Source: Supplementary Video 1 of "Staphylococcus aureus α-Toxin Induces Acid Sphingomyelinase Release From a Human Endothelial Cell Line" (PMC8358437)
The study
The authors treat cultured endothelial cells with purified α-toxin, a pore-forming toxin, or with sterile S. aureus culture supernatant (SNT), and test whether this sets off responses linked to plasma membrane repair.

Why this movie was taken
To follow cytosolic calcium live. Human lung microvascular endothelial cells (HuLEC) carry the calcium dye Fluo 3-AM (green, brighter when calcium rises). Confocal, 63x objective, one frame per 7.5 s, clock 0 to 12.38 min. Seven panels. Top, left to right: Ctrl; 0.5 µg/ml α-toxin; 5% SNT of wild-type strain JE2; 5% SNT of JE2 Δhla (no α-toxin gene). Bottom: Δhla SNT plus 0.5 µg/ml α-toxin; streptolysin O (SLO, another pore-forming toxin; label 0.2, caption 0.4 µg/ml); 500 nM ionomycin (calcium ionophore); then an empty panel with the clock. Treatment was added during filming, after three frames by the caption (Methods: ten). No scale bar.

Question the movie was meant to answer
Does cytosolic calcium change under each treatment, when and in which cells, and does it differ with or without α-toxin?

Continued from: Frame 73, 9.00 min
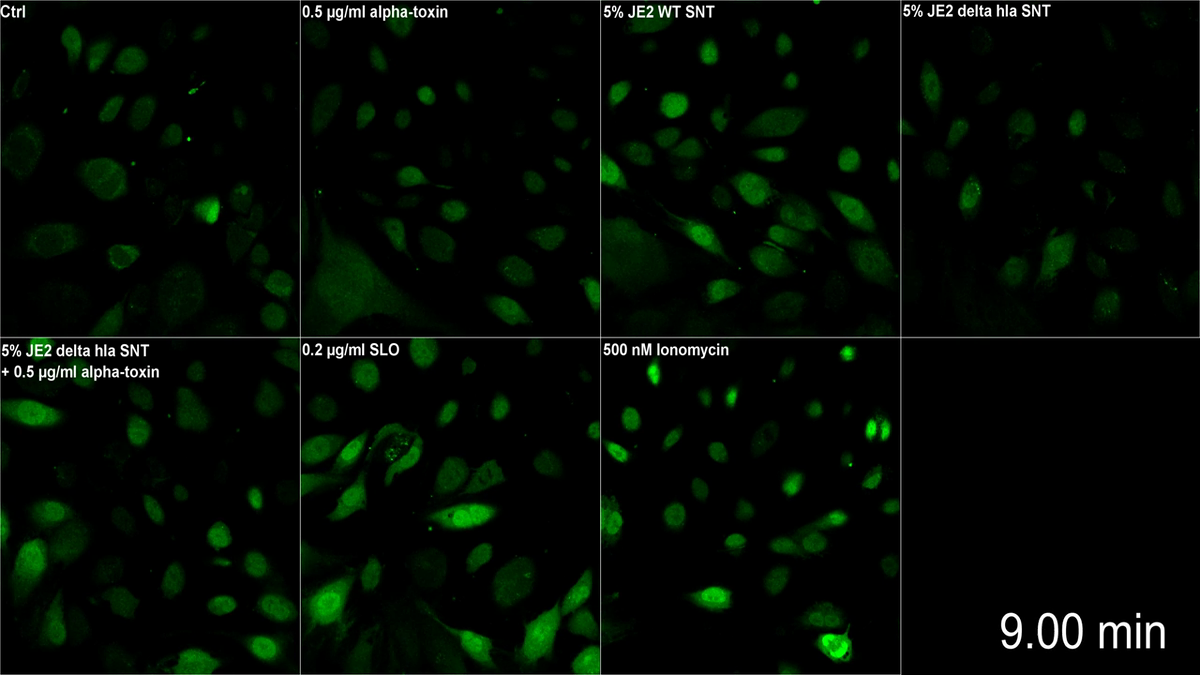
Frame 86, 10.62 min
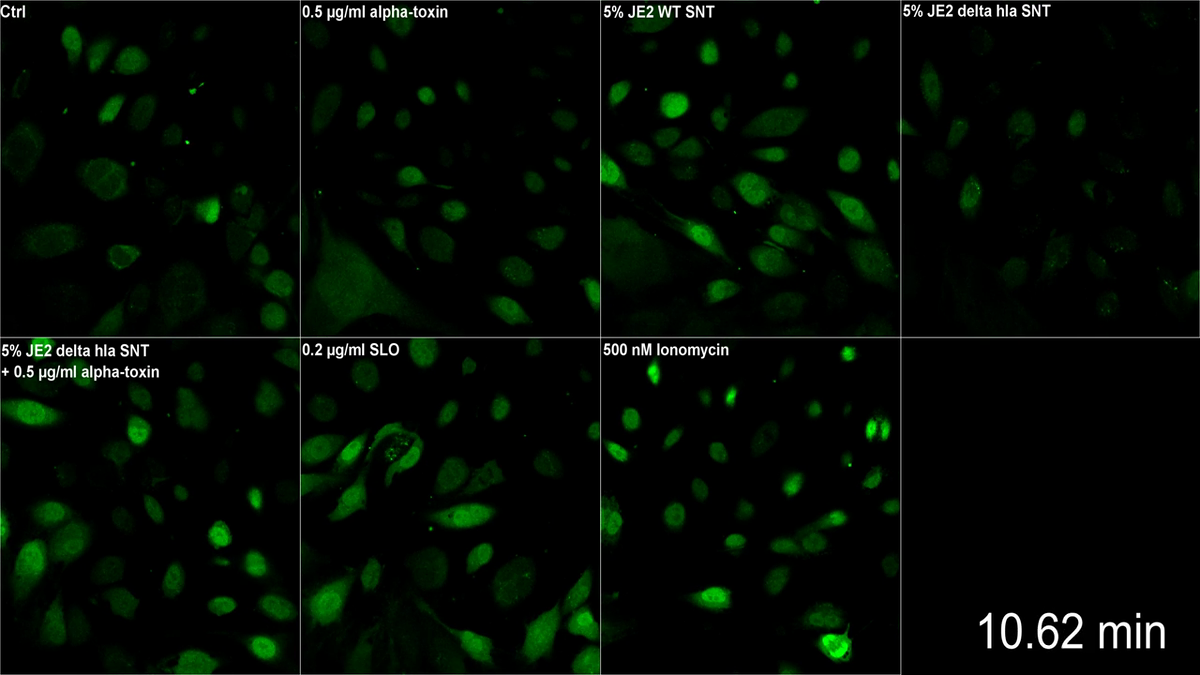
The untreated endothelial cells keep oscillating: the compact control cell refills through its nucleus by 9.50-9.75 min and is back to a dim rim by 10.12. This third rise within about two and a half minutes, at uneven intervals, suits repeated ER release and re-uptake across an intact membrane. A large control cell also brightens at 9.50 and clears by 9.75.

Add-back cells instead gain and hold: two rounded cells brighten by 9.75 and stay up, a large dim cell is fuller by 10.62, and about four in five now stand well above their own start. As they fill, their flashing dies away, much as it did earlier in the cells given toxin alone or wild-type supernatant, which remain flat and silent. A rise that stays up while flashes stop fits slow influx through α-toxin pores better than prolonged release, and here it has come minutes later than with toxin alone.

Under SLO, a large lower-edge cell flares at 9.50 and subsides in steps, while the two-nuclei spindle cell keeps dimming. The flaring cell therefore retains usable dye and can still clear calcium. With Δhla supernatant, a large cell dims by 9.25, partly refills near 10.12 and fades again, so flashing persists in supernatant that lacks the toxin. Ionomycin cells hold.

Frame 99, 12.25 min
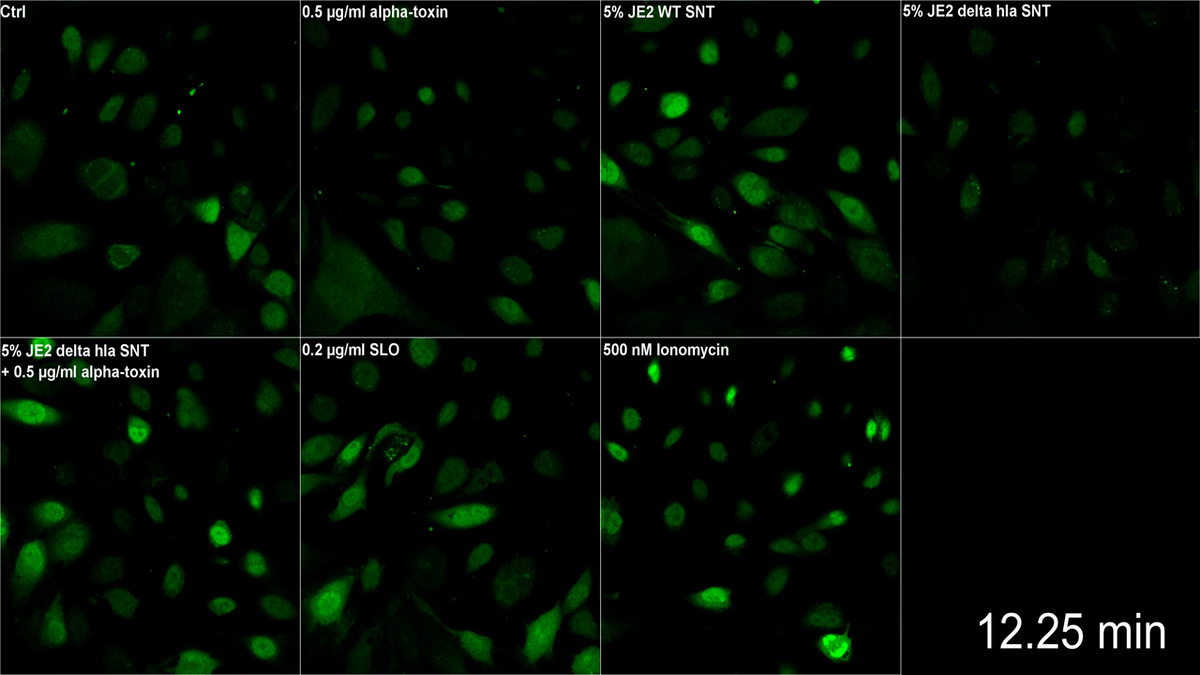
The SLO-treated cells can still renew and clear calcium signals about 11 minutes after treatment. The large lower-edge cell dims to 11.12 min, then refills by 11.50 and stays raised. The two-nuclei spindle cell brightens at the same time, nuclei included, before easing by 12.25, so it kept usable dye, and dye escape alone cannot explain its earlier decline. Renewed ER release is likely, although new pores followed by repair remain possible.

Control cells do the same without toxin: the compact oscillating cell fills at 11.12 and empties by 11.50, while a triangular cell and an upper oval cell flare by 12.00 and only the first stays bright at 12.25. Neighbouring Δhla-supernatant cells rise at 11.75, and by 12.25 one has cleared and the other has eased.

No such flashing is left in cells given α-toxin alone or wild-type supernatant, and almost none in the add-back, which is now a raised plateau. Loss of spontaneous signalling is thus shared by the three groups that contain α-toxin and absent from Δhla supernatant, although ionomycin also silences cells, so it more likely reflects disturbed calcium stores or energy supply than a specific toxin signal. Ionomycin cells hold.

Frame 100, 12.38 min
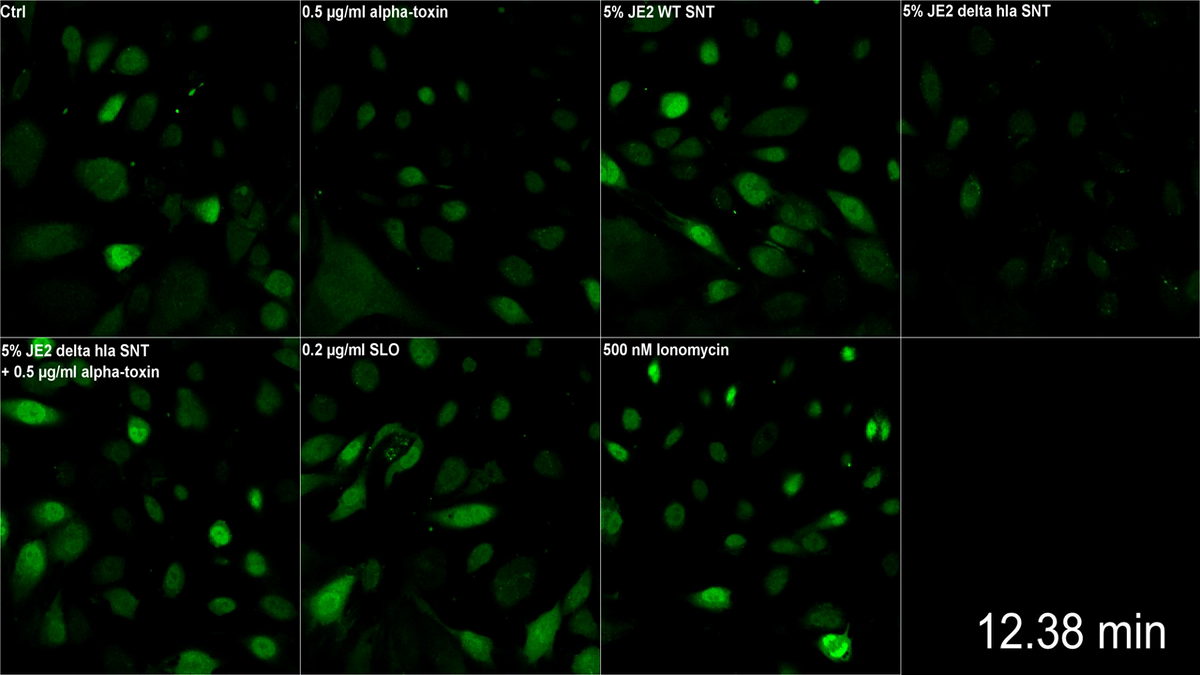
Untreated endothelial cells are still releasing and clearing calcium as the movie ends. Within this last 7.5 s the compact oscillating control cell goes from a dim rim to filled, nucleus included, so its cycle continues without toxin. An upper oval cell brightens, a large cell's dark interior partly fills, and the neighbour of a still-bright cell faintly rises, while a triangular cell falls sharply. That asymmetry, rapid rises beside a rapid fall, suits ER release and re-uptake in individual cells, not a focus shift.

In Δhla supernatant several cells dim. α-Toxin-only cells sit near their starting level, wild-type supernatant and add-back cells remain raised, and SLO and ionomycin cells hold; almost none of these cells changes between the last two frames.

The movie thus separates prompt entry within one frame (SLO, ionomycin) from a delayed, smooth, population-wide rise and fall with α-toxin alone or wild-type supernatant, a still later stepwise rise in the add-back, and reversible flashing without lasting elevation in control and Δhla supernatant. The delayed rises fit influx through α-toxin pores, but nothing here reports pores directly.

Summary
Endothelial cells keep cytosolic calcium low by pumping it out and into the ER; membrane holes, ionophores or ER release raise it, and Fluo-3 reports the balance. Before about 1.3 min, cells in every group flash and recover, probably through ER release. At 1.38 min nearly all SLO and ionomycin cells brighten within one 7.5 s interval. Fluid addition also raises many control and Δhla cells briefly (1.50-1.88). Ionomycin cells peak near 1.88, lose about a third by 3.50, then ease slowly. SLO cells partly recover, rise again around 3.25-4.38 and decline unevenly. Cells given α-toxin alone show a first rise at 1.50-1.88, then a smooth rise shared by nearly all cells from about 2.75, typically 3.6-fold at about 4.4 min, and are back near their start by about 6. Wild-type supernatant cells begin asynchronously at about 2.4 min, climb together from 4.00 to a typical 4.6-fold peak near 5.3, fall by about 7.1 and stay moderately raised. Add-back cells clear their first response by 2.25, flash again from about 3.9, then build a raised plateau by 10.62. Δhla cells flash and slowly dim. Control cells oscillate to the end, whereas cells in the three toxin-containing groups stop flashing.

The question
Largely yes. Calcium changes under SLO and ionomycin promptly and in nearly every cell (1.25 versus 1.38 min). α-Toxin alone gives a delayed, large, reversible rise in about nine cells in ten (2.62, 4.38, 6.12). With supernatants the toxin gene matters in these fields: wild-type cells rise together (5.12) while Δhla cells stay dim apart from single flashes, and adding toxin to Δhla supernatant restores a sustained rise, but minutes later and without the sharp peak (10.62). From other work, α-toxin pores admit extracellular calcium (PMC3717774), which fits, but ER release may contribute and nothing here reports pores. There is one field per treatment, the dye is not ratiometric, addition alone stirs cells, and Δhla cells lose baseline signal steadily, perhaps by bleaching or dye loss, so their dim ending overstates the difference from wild type.

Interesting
1. Toxin-exposed cells fall silent. After their rise, α-toxin (from 6 min) and wild-type supernatant cells (from 7 min) hold flat signals, and add-back flashing fades by about 10 min, while control and Δhla cells keep flashing. Fairly sure of the pattern, unsure of the cause: emptied ER stores, ATP loss or partial dye loss are possible, and ionomycin silences cells too. Adding ATP or thapsigargin late would test the stores, and a calcium-insensitive co-dye would test dye loss.

2. The second SLO rise spreads between neighbours (3.75-4.12 min) and reaches a long-silent cell. Injured cells may relay calcium through ATP or gap junctions. Moderately sure of the sequence, unsure of the cause. Apyrase or gap-junction blockers should stop a relay; thapsigargin would test ER release.

3. Toxin alone peaks first, wild-type supernatant about a minute later, and add-back only builds slowly. Other secreted products may delay toxin binding or assembly, or active toxin amounts may differ. Low confidence from single fields. Measure toxin in the supernatant, titrate add-back over replicate fields, and remove extracellular calcium or block ADAM10.

